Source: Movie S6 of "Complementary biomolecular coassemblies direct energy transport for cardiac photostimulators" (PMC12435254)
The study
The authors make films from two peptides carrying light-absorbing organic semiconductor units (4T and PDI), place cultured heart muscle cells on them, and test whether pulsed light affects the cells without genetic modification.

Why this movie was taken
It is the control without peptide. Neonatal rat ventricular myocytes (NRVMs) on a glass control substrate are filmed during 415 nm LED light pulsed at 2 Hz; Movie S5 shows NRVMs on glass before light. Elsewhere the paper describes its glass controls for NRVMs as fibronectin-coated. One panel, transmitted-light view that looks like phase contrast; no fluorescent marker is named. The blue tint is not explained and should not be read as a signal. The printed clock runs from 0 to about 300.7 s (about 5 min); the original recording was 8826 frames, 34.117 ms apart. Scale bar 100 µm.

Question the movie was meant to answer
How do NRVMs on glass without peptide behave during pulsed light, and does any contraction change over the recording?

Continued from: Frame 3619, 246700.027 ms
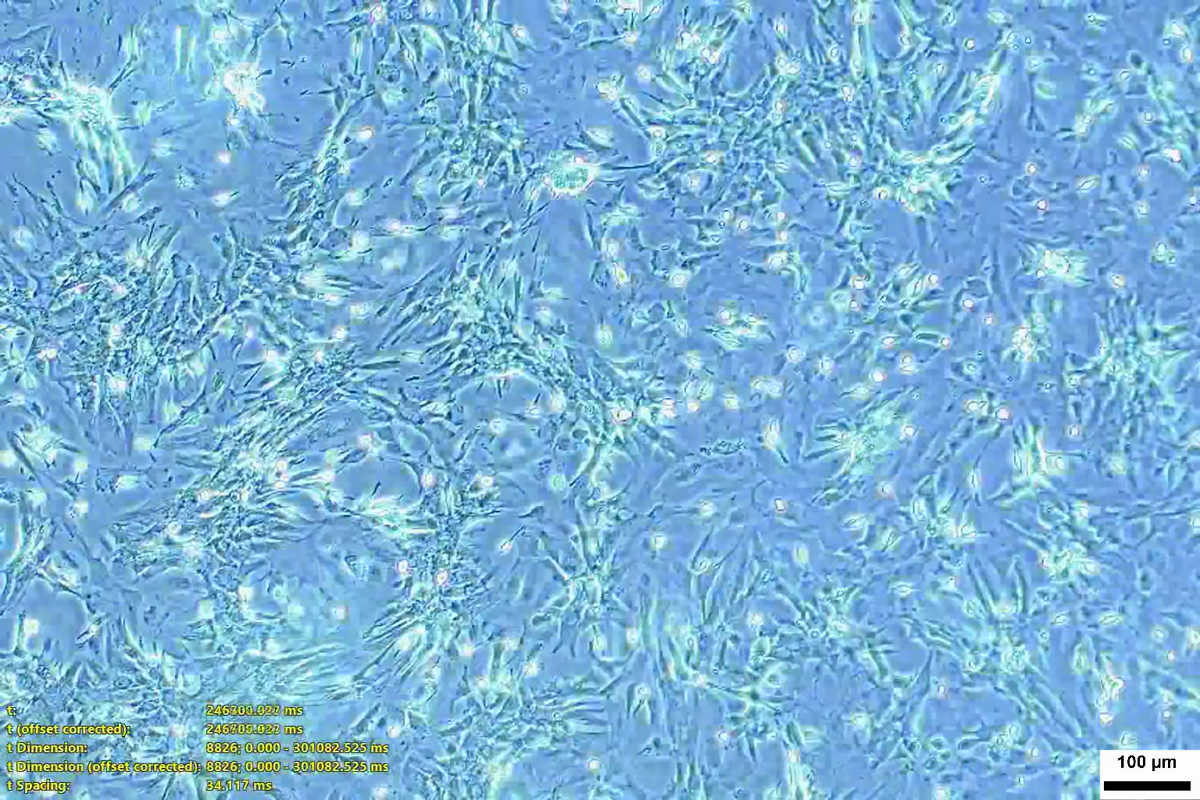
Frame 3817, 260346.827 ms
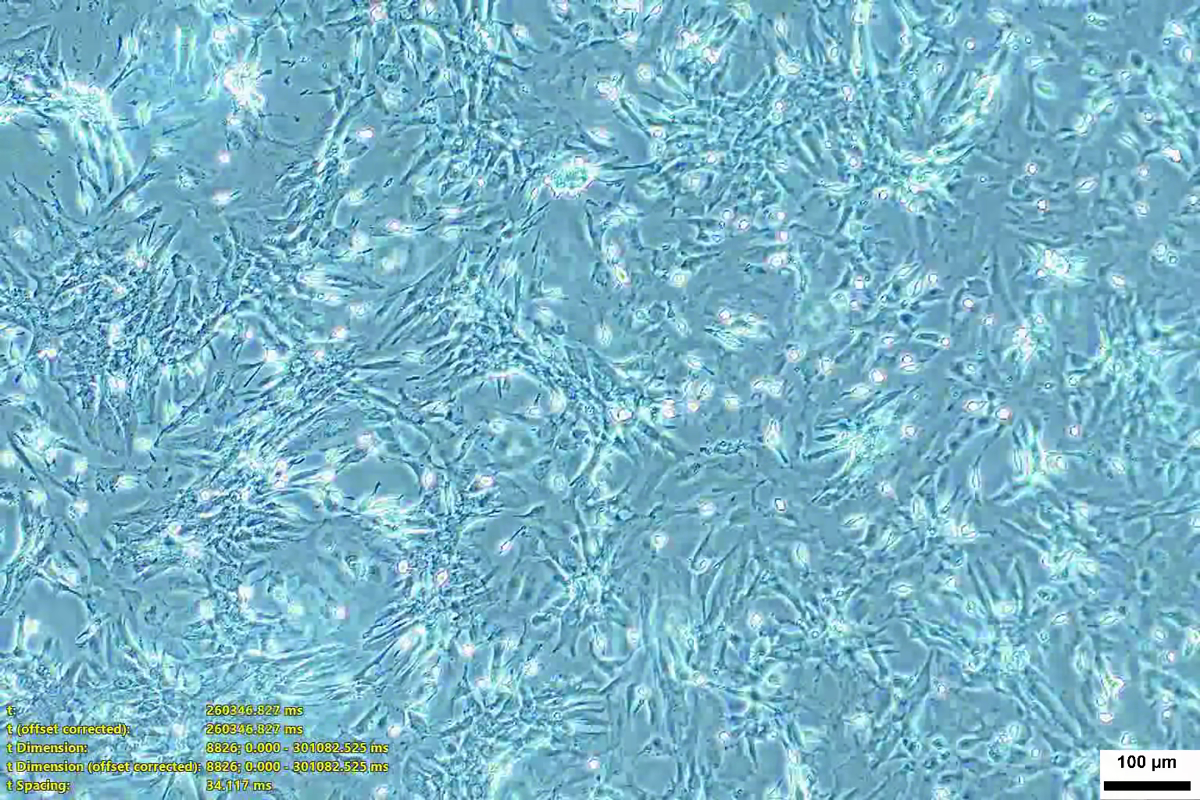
The largest network contracts once more, at 256.5 s, in the same image as the border foci and by up to about 4 µm. The border focus also beats without it, at 247.8, 251.1, 258.2 and 259.3 s. The strength and pattern of the network twitch match those seen early in the recording, so its contractile response has not visibly weakened or spread after more than four minutes.

The irregular border beats invite an oxidative explanation. In other heart cells, reactive oxygen species can oxidise ryanodine receptors and activate CaMKII, increasing calcium leak; late sodium current and sodium-calcium exchange can then promote extra beats [PMC8516771]. But the same field beat irregularly in Movie S5 before any light, so such a mechanism is not required here and nothing in this movie reports it. Spontaneous automaticity with patchy coupling is the simpler reading. Resting outlines recover, and round cells stay attached.

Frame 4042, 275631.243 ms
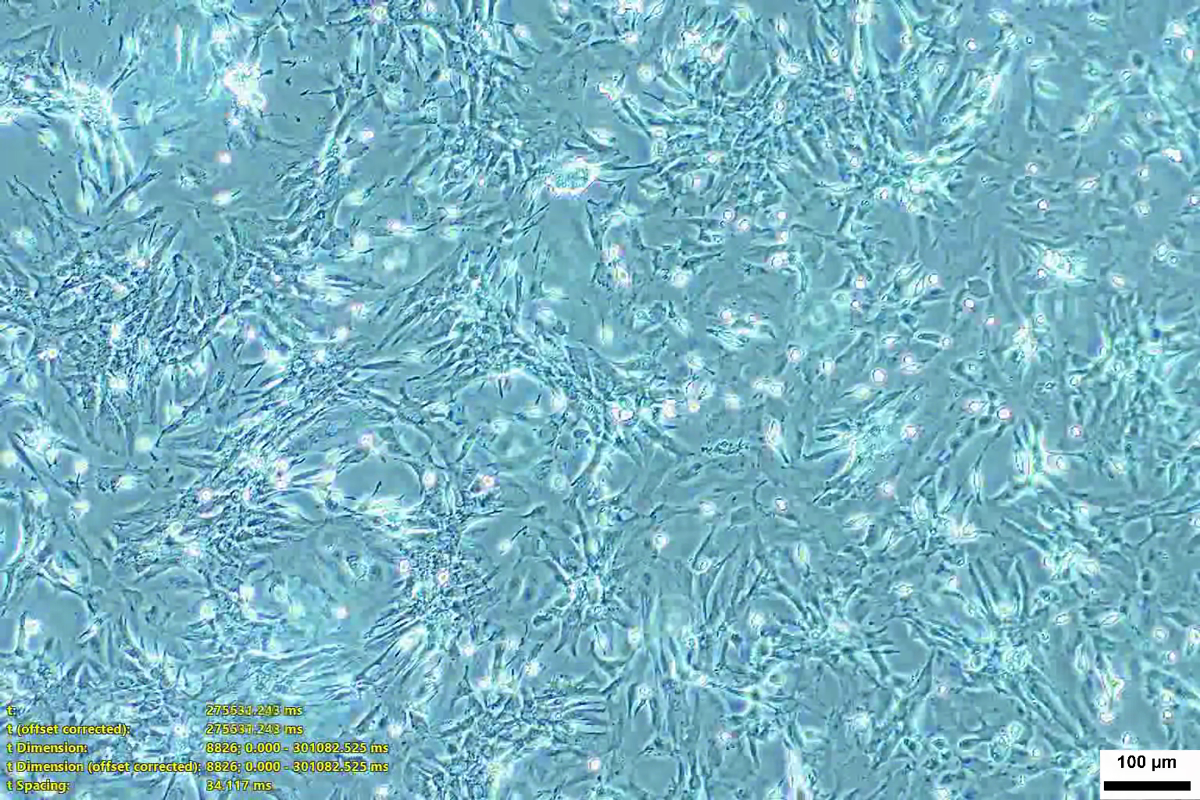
Activity thins out. The border foci are caught shortening at 264.7 and 265.8 s, then not until 274.0 and 275.6 s, and the isolated patch appears only once, at 264.2 s. The largest network, the granular network and the outlying group do not contract. A source that slows without any change in resting shape probably has a weaker pacemaking drive rather than injury, which would more often bring shortening or rounding. Such pauses also occur in Movie S5 without light.

Rigid glass has not prevented shortening in these cells, which have moved several micrometres per twitch. On hard coated surfaces, myocytes can contract rhythmically for days but eventually lose rhythm and myofibrils [PMC4452796]. That could contribute to the sparse beating, but culture age and sarcomeres are not shown, so it remains a guess. Light pulses continue at 2 Hz, with no matching contractions, and the round cells stay attached.

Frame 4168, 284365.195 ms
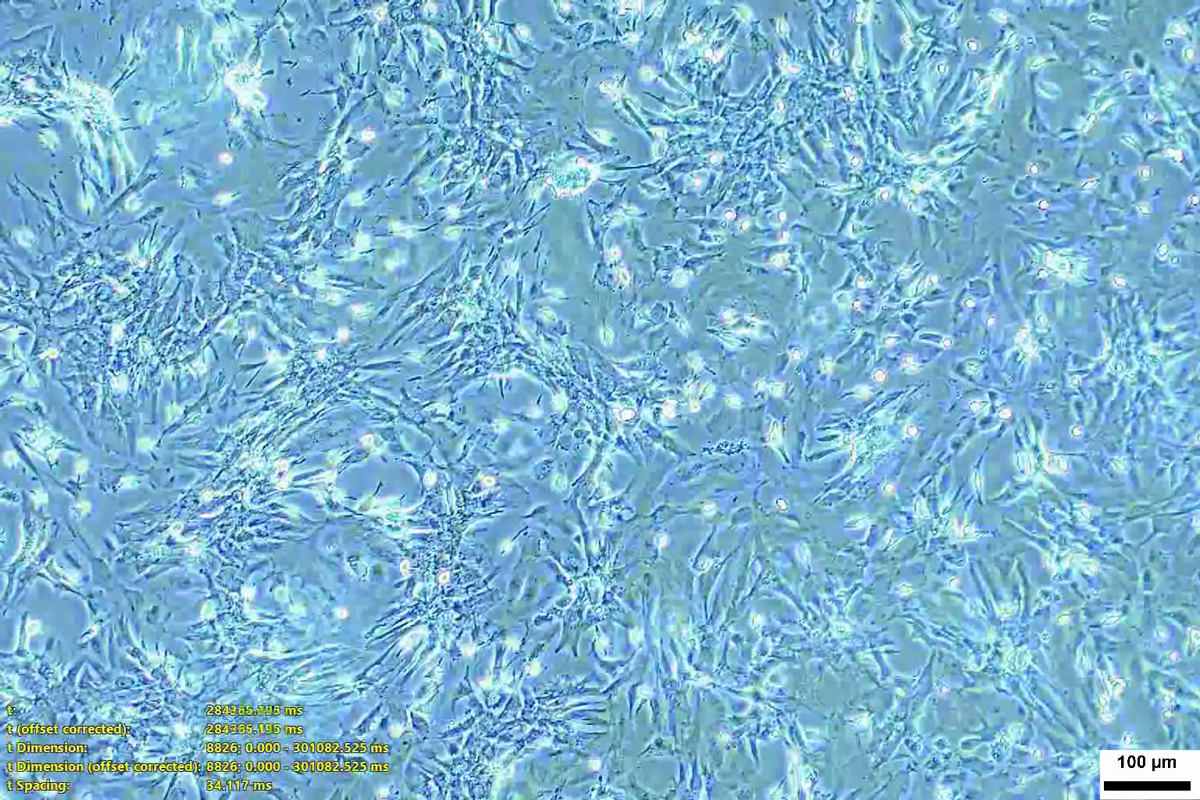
The large networks stay at rest, and the border foci are caught in only one new beat, at 283.8 s, which the largest network does not follow. The star-shaped foci, the fan and the thinner cells between them keep their lengths over about 17 pulses. The silence is physiological rather than mechanical: the same network has shortened by several micrometres in earlier twitches, so anchorage and arrangement do not hide its contraction.

Those twitches also showed how the arrangement works. Processes on different sides of a star-shaped focus pull toward its centre, so their opposing forces partly cancel there and movement is greatest along the processes. The fan, lying mainly to one side of its focus, slides toward it. With neither moving now, the network is probably simply not being excited. The light pulses alone do not supply that trigger, and no lasting shortening or detachment is visible.

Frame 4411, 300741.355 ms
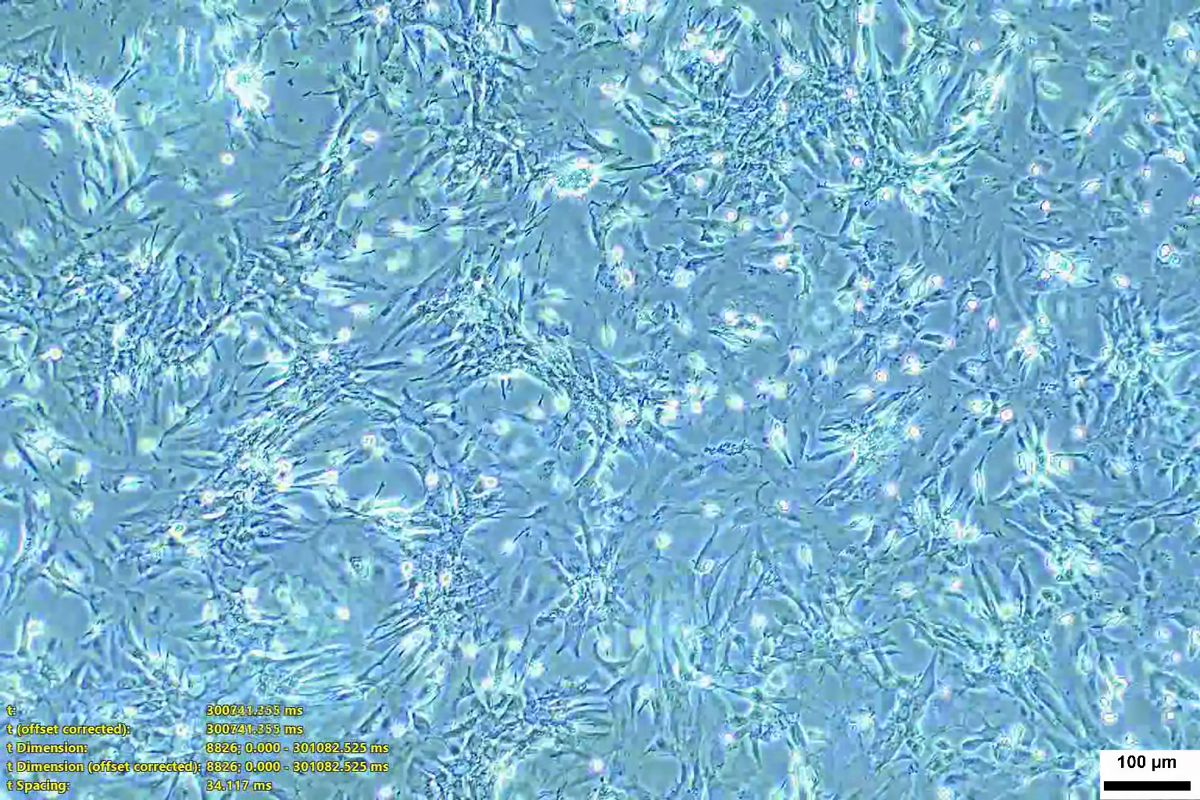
The myocytes end the recording still contracting spontaneously. At 285.5 s the largest network pulls inward by up to about 4 µm with its border foci. At 294.2 s the granular network contracts separately, followed in the next image by the border focus and the small isolated patch. Each relaxes, and resting processes and round cells keep their relative places. A slow shift of all cells together fits stage drift.

Excitability and contractility therefore survive five minutes of pulsed light on glass, without contracture or visible detachment. Contractions of the large networks remain rare and unrelated to the 2 Hz cycle, so native light absorption is not pacing them. The border foci beat faster for part of the recording and then slowed, but Movie S5 shows similar starts and stops without light. If cells on peptide respond, light-independent effects of the film on adhesion and excitability must still be separated by comparing them with and without light.

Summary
Neonatal myocytes contract when depolarisation admits calcium through L-type channels, triggers further release from the sarcoplasmic reticulum and activates the sarcomeres. Gap junctions can spread this excitation. Without peptide, 415 nm light has no designed route to their membranes, although native flavins or porphyrins could absorb it.

The cells form dense foci with radiating processes, joined by flat cells, some probably fibroblasts. They contract spontaneously in separate territories. The largest network pulls inward by about 2-6 µm in at least 15 twitches, from 15.8 to 285.5 s; a granular network does so four times and an outlying group three times. A small isolated patch beats every few seconds from the start. Two small foci bordering the largest network twitch rarely until about 120 s, then every 2-5 s for much of the time to about 260 s, before slowing. Most displacement is gone by the next image. Resting processes keep their lengths, round cells stay attached, and no contracture appears. The cells drift together by about 7 µm between 143 and 301 s. Calcium, voltage and oxidative stress were not measured.

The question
Largely answered. On glass, myocytes beat spontaneously and irregularly during the light, but the pulses do not pace them. Light flashes visible in the images recur at 2 Hz, the images sample the whole cycle, and beats fall at no preferred phase. Contraction does change: the border foci beat more often from about 120 to 260 s. Movie S5, the same field before light, shows comparable irregular runs, pauses and patches switching on, so nothing here attributes this change to light. In Movie S2, on peptide, contraction spread over much of a different field from about 120 s and faded after about 254 s, far exceeding anything here. Images 0.55 s apart miss some twitches, so counts are minimum values; exact rates, twitch shape and small effects of light need the full-rate recording and replicate dishes.

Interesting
1. Every caught twitch of the largest network occurs with, or one image after, a twitch of the border foci, never one image before, yet most later border beats do not spread. This suggests a pacemaking region with intermittent conduction block. The order is fairly clear, the mechanism a guess. Voltage mapping, connexin-43 staining and laser cuts between border and network would test it.

2. Curved cells border rounded, thinly covered spaces and are pulled toward the foci in each twitch, yet the spaces keep their resting outlines. Adhesion may restore them, or patchy coating may exclude cells. Fibronectin staining, traction-force measurements on compliant gels and laser cuts would separate these.

3. Round, refractile cells keep their places through the twitches and drift, so most are probably tethered. They could be dying, poorly spread or settled on other cells. Viability dyes, troponin staining and a gentle wash, with and without light, would test this.

